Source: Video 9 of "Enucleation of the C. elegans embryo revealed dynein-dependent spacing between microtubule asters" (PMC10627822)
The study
The authors make C. elegans embryos without chromosomes by mating emb-27(g48ts) males (sperm lacking chromosomes) with klp-18(RNAi) hermaphrodites (oocytes that can lose all chromosomes to the polar body). They film the centrosomes and knock down genes to ask what positions them relative to one another.

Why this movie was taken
It is one of a set of knockdowns in enucleated embryos. Here dyrb-1, encoding the roadblock subunit of the dynein complex, is knocked down by RNAi. Centrosomes (γ-tubulin, tbg-1::GFP), chromosomes (GFP::histone H2B) and cell membrane (GFP::PH PLCδ1) all carry GFP, so all appear in one grey channel; polar bodies can also show chromosome signal. Single panel, maximum z-projection, one image per min, clock read as h:min (00:00 to 00:28), scale bar 10 µm. The period filmed corresponds to the two-cell stage of control embryos. Time 0 is when the representative sister centrosomes were first detected; yellow arrows mark them in the first five frames.

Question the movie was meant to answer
How do the centrosomes move, and how does the distance between sisters change over time, when dyrb-1 is knocked down in an enucleated embryo?

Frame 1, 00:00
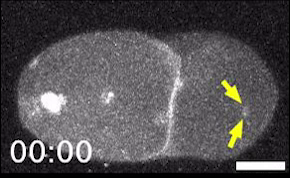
This C. elegans embryo is running its early division cycle without chromosomes to segregate. Each centrosome, a centriole pair wrapped in γ-tubulin-rich material, nucleates microtubules and duplicates once per cycle. Normally, sisters separate while tethered to the nucleus, and the spindle later links them. Dynein anchored at the nuclear envelope, at the cortex and on cytoplasmic organelles pulls on their microtubules. With no nucleus or spindle, what remains is cortical and cytoplasmic pulling plus any direct interaction between the asters. Knocking down the roadblock subunit DYRB-1, which in other one-cell embryo work is needed for organelle transport and cytoplasmic pulling, tests how much sister spacing depends on dynein.

The embryo now appears partitioned despite lacking a nucleus: PH-labelled membrane crosses it, separating a larger cell from a smaller one, probably AB and P1. In the smaller cell, the arrowed sisters are barely resolved, roughly 1–2 µm apart, and lie well toward the outer end. Their faint γ-tubulin signal suggests newly separating centrosomes with little pericentriolar material. The saturated mass in the larger cell is far too big for a centrosome and is probably polar-body chromatin. The smaller bright body nearer that cell's middle could be chromatin or centrosomal; the shared GFP label cannot distinguish them yet.

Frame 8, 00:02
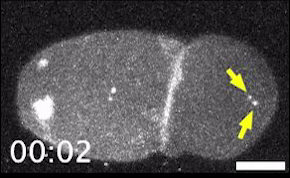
Both cells now appear to be recruiting γ-tubulin and resolving their duplicated centrosomes. In the smaller cell, the faint arrowed signal condenses into a tight doublet by 00:01 and into two compact spots about 1.7 µm apart by 00:02, consistent with pericentriolar material building up as the cell cycle advances, though some brightening could be focus. The pair also shifts roughly 2 µm and comes to lie obliquely, still near the outer cortex. Such a small early gap needs little force: loss of the link between sisters plus growing microtubules, or residual dynein pulling after partial knockdown, could produce it.

The ambiguous body in the larger cell has resolved into two spots of unequal brightness about 1.8 µm apart, so it is most likely AB's own sister centrosomes rather than chromatin.

The membrane between the cells briefly bulges toward the smaller cell at 00:01, then straightens and tilts, suggesting shifting cortical tension across a still-deformable contact.

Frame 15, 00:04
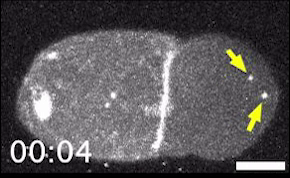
The sister centrosomes in the smaller cell are now being driven apart without a nucleus, and separation is speeding up: their spacing grows from about 1.7 to 2.6 µm by 00:03 and 4.6 µm by 00:04. One moves laterally and the other approaches the outer cortex, so the pair is not simply carried along as a unit. Probably growing asters now reach the nearby cortex, where residual dynein could pull them in different directions. Direct pushing between the asters or cytoplasmic pulling remains possible, since RNAi may be incomplete.

The presumed AB sisters, deep in their cell, open only from about 1.8 to 2.3 µm while shifting slightly together. This contrast fits a contribution from cortical proximity, although differences in cell-cycle timing or separation in depth hidden by projection could also explain it.

The PH-labelled contact becomes narrower and straighter and shifts toward the larger cell, suggesting that the two cells' tensions are still rebalancing.

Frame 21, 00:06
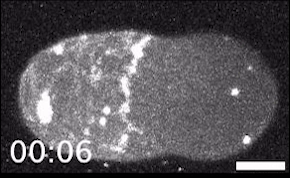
The arrowed sisters are now separating faster, from about 4.6 to 6.3 µm by 00:05 and roughly 10 µm by 00:06. One runs along the outer cortex while the other turns inward, each moving about 5–6 µm in the last minute. Residual cortical dynein could pull the first; the inward move needs another force, perhaps aster repulsion, cytoplasmic pulling or flow. Separation clearly needs no nucleus or spindle and survives this knockdown, though the knockdown may be partial.

A third sister pair probably appears in the same compartment. One dim focus lies near the lateral cortex at 00:05; at 00:06 it is gone and two dim foci sit about 8 µm apart, almost symmetrically about its place. They are fainter than the arrowed sisters, as if they began collecting γ-tubulin later. Sperm from emb-27 males deliver extra centrioles (PMC3722485), so a surplus pair is plausible; one-minute gaps leave the pairing inferred.

The presumed AB sisters grow brighter and larger, consistent with pericentriolar material maturing, yet travel as a pair and stay about 2.4 µm apart, so maturation alone is not separating them.

The PH-labelled partition thickens and tilts, then becomes jagged and broken, moving into AB's side and away from the outer indentations. This looks more like an unstable, possibly regressing division membrane than the simple tension rebalancing suggested earlier; membrane folding out of plane remains possible.

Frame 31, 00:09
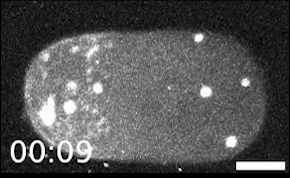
The embryo now appears to abandon its partition: the PH-labelled membrane breaks into fragments that retreat anteriorly, PH-bright patches spread across the anterior surface, and the cortical indentations smooth out by 00:08. This favours failed, regressing cytokinesis, with the loosened membrane probably folding or carried forward by cortical flow. My "AB" and "P1" labels now mean regions of what is probably one shared cytoplasm.

The anterior sisters, previously coupled, separate steadily from about 2.4 to 3.5, 5.4 and 6.9 µm as their γ-tubulin foci enlarge. Because they do this deep inside, close cortical contact is not essential; later cycle timing explains their delay better. Aster repulsion or residual cytoplasmic pulling could drive them.

The arrowed posterior pair, if correctly tracked, has nearly stopped separating: it reaches about 11.8 µm at 00:07, then holds near 11.7 µm, suggesting balanced forces or a spacing limit.

The probable third pair, one focus by the opposite lateral cortex and one near the posterior end, keeps spreading, from about 8 to 11, 12 and 13 µm. Both foci grow from dim specks to large bright spots within three minutes, as centrosomes collecting γ-tubulin would, which makes chromatin unlikely despite the shared GFP.

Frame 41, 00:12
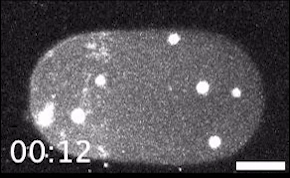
The embryo now probably behaves as one compartment, its centrosomes spreading through it after the division membrane has largely disappeared. The remaining PH-labelled fragments fade, and so does the faint body beside the anterior pair, which was therefore more likely membrane than a centrosome.

The anterior sisters reach about 8.5 µm apart at 00:12, after hovering around 7 µm until 00:11, so they are still separating, though unevenly.

In the posterior, the focus along one lateral cortex slides about 5 µm anteriorly, mostly after 00:10, leaving its probable sister near the posterior end about 17 µm away. The arrowed sister by the opposite cortex shifts about 3.5–4 µm. Both lateral foci stay roughly 10–12 µm from the large central focus, the other arrowed sister. Holding such spacing during movement suggests mutual aster repulsion, or pulling balanced across shared cytoplasm; flow could contribute to the anterior drift.

The four posterior foci persist as compact spots, so with the anterior pair the embryo carries six probable centrosomes, best read as three sister pairs. Two pairs would be expected after normal fertilization; the surplus fits the extra centrioles that emb-27 sperm deliver (PMC3722485).

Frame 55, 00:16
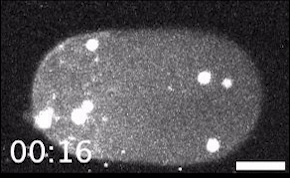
The shared cytoplasm is now rearranging its centrosomes, so sister separation is not permanent here. The anterior sisters close steadily from about 8.5 to 2.7 µm in projection, mostly because the smaller one moves toward its nearly stationary partner. Both stay bright, so loss of γ-tubulin does not explain the approach. Inward cytoplasmic forces or microtubule links could draw them together; approach in projection only is also possible.

The arrowed posterior sisters do the opposite: after minutes near 11 µm they resume separating, to about 14 µm by 00:16. Pairs sharing one cytoplasm therefore move in opposite senses, so local geometry matters as well as cycle stage.

One posterior focus travels anteriorly about 17 µm along the lateral cortex, speeding up from roughly 3 to 7 µm/min and ending nearly 29 µm from its probable sister. Residual cortical dynein could reel in its aster. Cortical flow is an alternative, but the focus near the opposite cortex barely moves. From 00:14 the traveller stays about 13 µm from the retreating anterior sister, which may be pushed by its aster.

The traveller's distance from the central posterior focus doubles to about 24 µm, so the 10–12 µm spacing I suggested was not a fixed limit. The central focus and its small posterior neighbour also draw closer, from about 7 to 5 µm.

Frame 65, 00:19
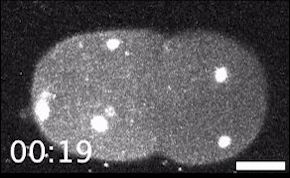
The embryo is now starting another attempt at cytokinesis, without chromosomes or a conventional spindle. Opposing indentations appear near mid-length by 00:18 and deepen by 00:19, between the anterior and posterior centrosome groups. In other embryos, RhoA-driven actomyosin contraction can be positioned by asters alone, so low microtubule density between these groups probably sets the furrow. The notches are shallow, and no continuous PH-labelled partition is visible.

The centrosomes probably begin shedding pericentriolar material as the cycle exits mitosis. The smaller anterior sister becomes a dim, patchy ring, while the central posterior focus turns ragged. That focus's small neighbour comes within about 2.5–3 µm, dims and is no longer resolved at 00:19, through fading or overlap.

The arrowed sisters reach their widest spacing, about 15.5 µm, at 00:17 and then close to about 14 µm by 00:19. The anterior sisters stop converging, remaining roughly 3 µm apart. Between 00:17 and 00:18 all foci shift posteriorly, including the former anterior traveller, which suggests bulk cytoplasmic flow accompanying contraction rather than independent aster pulling.

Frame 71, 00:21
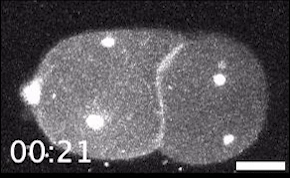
The embryo now completes, or nearly completes, a second partition, closing off its anterior and posterior centrosome groups without chromosomes or a conventional spindle. Short membrane ingressions mark the furrow at 00:20, and by 00:21 a PH-labelled boundary spans nearly the whole width, kinked and tilted at one side. This supports asters positioning the furrow, but the projection cannot prove complete closure, and the earlier partition regressed. The focus that travelled anteriorly is now on the anterior side, so its migration altered which centrosomes each compartment receives.

Pericentriolar material is probably dispersing further, as expected at mitotic exit. The smaller anterior sister fades until it is no longer resolved, while its partner keeps a grainy halo. A faint patch reappears beside the central posterior focus, about 2.3 then 3 µm away, either a disassembling neighbour or shed γ-tubulin material. The two bright posterior foci approach modestly, from about 13.7 to 12.3 µm.

The anterior cortex tapers around the protruding presumed polar-body chromatin, suggesting attachment as the cell rounds.

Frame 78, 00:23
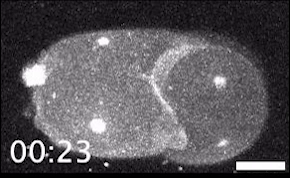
The embryo now keeps its second partition while briefly trying to divide the anterior compartment as well. At 00:22 a PH-labelled membrane branches about 7 µm from the kink in the partition, running between the two remaining bright anterior centrosomes, which lie roughly 17 µm apart. This probably reflects a furrow specified between their asters, again without chromatin. By 00:23 only a short stub remains, so the branch has probably regressed, although it could have tilted out of view.

The main boundary does not fragment as the first did. It bends sharply, with a broad, obliquely viewed face around the rounding posterior cell and an anterior lobe pushing past it, suggesting that unequal cortical tensions are reshaping the contact.

The posterior centrosomes stay about 12.5 µm apart while their γ-tubulin foci dim and become ragged or elongated; the faint neighbouring patch is gone by 00:22. The large anterior centrosome loses its grainy halo. These changes fit continuing pericentriolar disassembly, with little net sister movement during mitotic exit.

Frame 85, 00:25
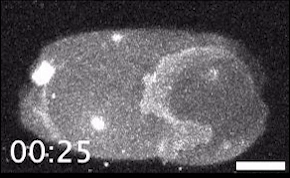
The embryo keeps its second partition while cortical forces deform both compartments. The PH-labelled boundary wraps more broadly around the posterior cell, and the anterior cell's lobe extends about 6 µm farther past it. The branch stub gives way to a ruffled patch on the partition, consistent with the failed anterior furrow collapsing back into it. At the anterior pole, from 00:24, a rounded protrusion swells about 3 µm beyond the former edge, leaving a membrane line at its base. It is probably a pressure-driven bleb, although out-of-plane folding could look similar. The presumed polar-body chromatin shifts inward beside it.

The posterior sisters lose much of their compact γ-tubulin signal, becoming a patchy ring and a diffuse smudge, while the two remaining anterior centrosomes, one of them the former posterior traveller, stay compact. In normal one-cell embryos, posterior pericentriolar material also disassembles faster, and cortical pulling, stronger there, helps fragment it (PMC5829501). A similar asymmetry may act here, though depth may contribute. The traveller slides about 3 µm posteriorly along the cortex, but its spacing from the large anterior centrosome stays near 17–18 µm. The posterior pair spreads from about 13 to 15 µm, perhaps carried by deformation.

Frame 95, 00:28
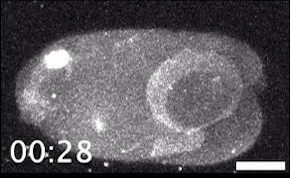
The posterior compartment now appears to divide between its two centrosomes. By 00:27 a PH-labelled line runs past one side of the rounded posterior cell, between the two fading foci. By 00:28 membrane encircles a domain about 19 µm wide around one focus, the other lies outside by the cortex, and the posterior pole is notched. Folding or wrapping by a neighbouring lobe could look similar, and closure is unproven.

γ-tubulin loss now reaches the two remaining anterior centrosomes, a few minutes after the posterior sisters. The former traveller stretches along the cortex into a faint streak, as if cortical pulling tears its weakening pericentriolar material, and the large one dims and frays. Spacings barely change, at about 18 µm between these two and 15 µm between the posterior sisters.

The anterior protrusion broadens as its basal membrane line breaks up, favouring a bleb being reabsorbed into the cell outline, while the presumed polar-body chromatin shifts about 4 µm.

Overall, in this embryo, centrosomes separate without a nucleus despite the knockdown, but three apparent sister pairs behave differently: the arrowed pair stays apart, the anterior pair comes back together, and the third is scattered to opposite ends. One movie cannot assign the forces.

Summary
Without a nucleus or spindle, centrosomes can be moved only by their asters acting on cortex, cytoplasm and one another. Here the embryo still ran one apparent centrosome cycle. From 00:00 to 00:07, γ-tubulin accumulated and the arrowed posterior sisters separated; a probable third pair appeared posteriorly at 00:05–00:06, and the deep anterior sisters separated from about 00:06. The partition broke up by 00:09, probably a regressed earlier cytokinesis, leaving a shared cytoplasm with six compact foci, probably three sister pairs. By 00:16 the anterior sisters had reconverged, the arrowed sisters had widened again, and one third-pair centrosome had travelled forward along the cortex. A new furrow began at 00:18 between the anterior and posterior groups and spanned nearly the full width by 00:21, showing that cleavage did not require segregating chromosomes. An enucleated embryo filmed from the one-cell stage likewise lost its first partition and later formed a second. A transient branch at 00:22 and the membrane encircling a posterior domain at 00:28 suggest further cleavage attempts. Compact γ-tubulin was lost from the smaller anterior sister by about 00:20, the arrowed pair by about 00:25, and the two remaining anterior centrosomes by 00:28, consistent with mitotic exit.

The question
Largely answered for this embryo. The arrowed sisters separated from about 1–2 µm at 00:00 to 4.6 µm at 00:04, about 10 µm at 00:06 and 11.8 µm at 00:07, held near 11–12 µm until 00:13, widened to about 15.5 µm at 00:17, closed to 12 µm at 00:22 and ended near 15 µm, if tracking is correct. One sister followed the cortex while the other moved inward. The anterior sisters stayed near 2.4 µm until 00:06, reached about 8.5 µm at 00:12 and returned to 2.7 µm by 00:16. For comparison, one enucleated embryo without these knockdowns reached 10.6 µm at 00:07 and 14–16 µm later, much like this one. In a gpr-1/2;dyrb-1 embryo the sisters stayed at 2–3.5 µm until about 00:18, and in a dhc-1 embryo doublets stayed near 2 µm until about 00:10. So losing DYRB-1 alone seems to spare most separation, while cortical (GPR-1/2-linked) dynein probably drives much of it. These are single embryos; knockdown strength is unknown and projection underestimates distance.

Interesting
1. *A third pair (00:05–00:16).* One dim posterior focus was replaced within a minute by two, about 8 µm apart, later 13 µm (00:09) and 29 µm (00:16). Sperm from emb-27 males deliver extra centrioles (PMC3722485), and the dhc-1 and gpr-1/2;dyrb-1 embryos also hold six foci as three doublets, so the count is not a DYRB-1 effect. Confident these are centrosomes; the pairing is inferred. Test with a separately coloured SAS-4 or SAS-6 marker and faster imaging.

2. *Reversible sister separation (00:12–00:16).* The anterior sisters reconverged while still bright, as another centrosome approached along the cortex and the arrowed sisters spread. A neighbouring aster may push sisters together, or inward forces may dominate. Convergence in projection is clear; cause is a guess. Test with 3D tracking, microtubule imaging and laser ablation of the approaching centrosome.

3. *Posterior centrosomes fade before most anterior ones (00:22–00:28).* In the control two-cell embryo AB runs ahead of P1, yet here the posterior sisters lose γ-tubulin before the large anterior centrosome and the former posterior traveller. The enucleated embryo without these knockdowns shows the same order, so it is probably not caused by the knockdown. In one-cell embryos posterior pericentriolar material disassembles faster, and removing GPR-1/2 slows it (PMC5829501); a similar cortical asymmetry could act here. The early loss of the smaller anterior sister shows the order is not strict. Low-to-moderate confidence. Test with PAR-2 and mitotic markers across many embryos, with and without gpr-1/2(RNAi).

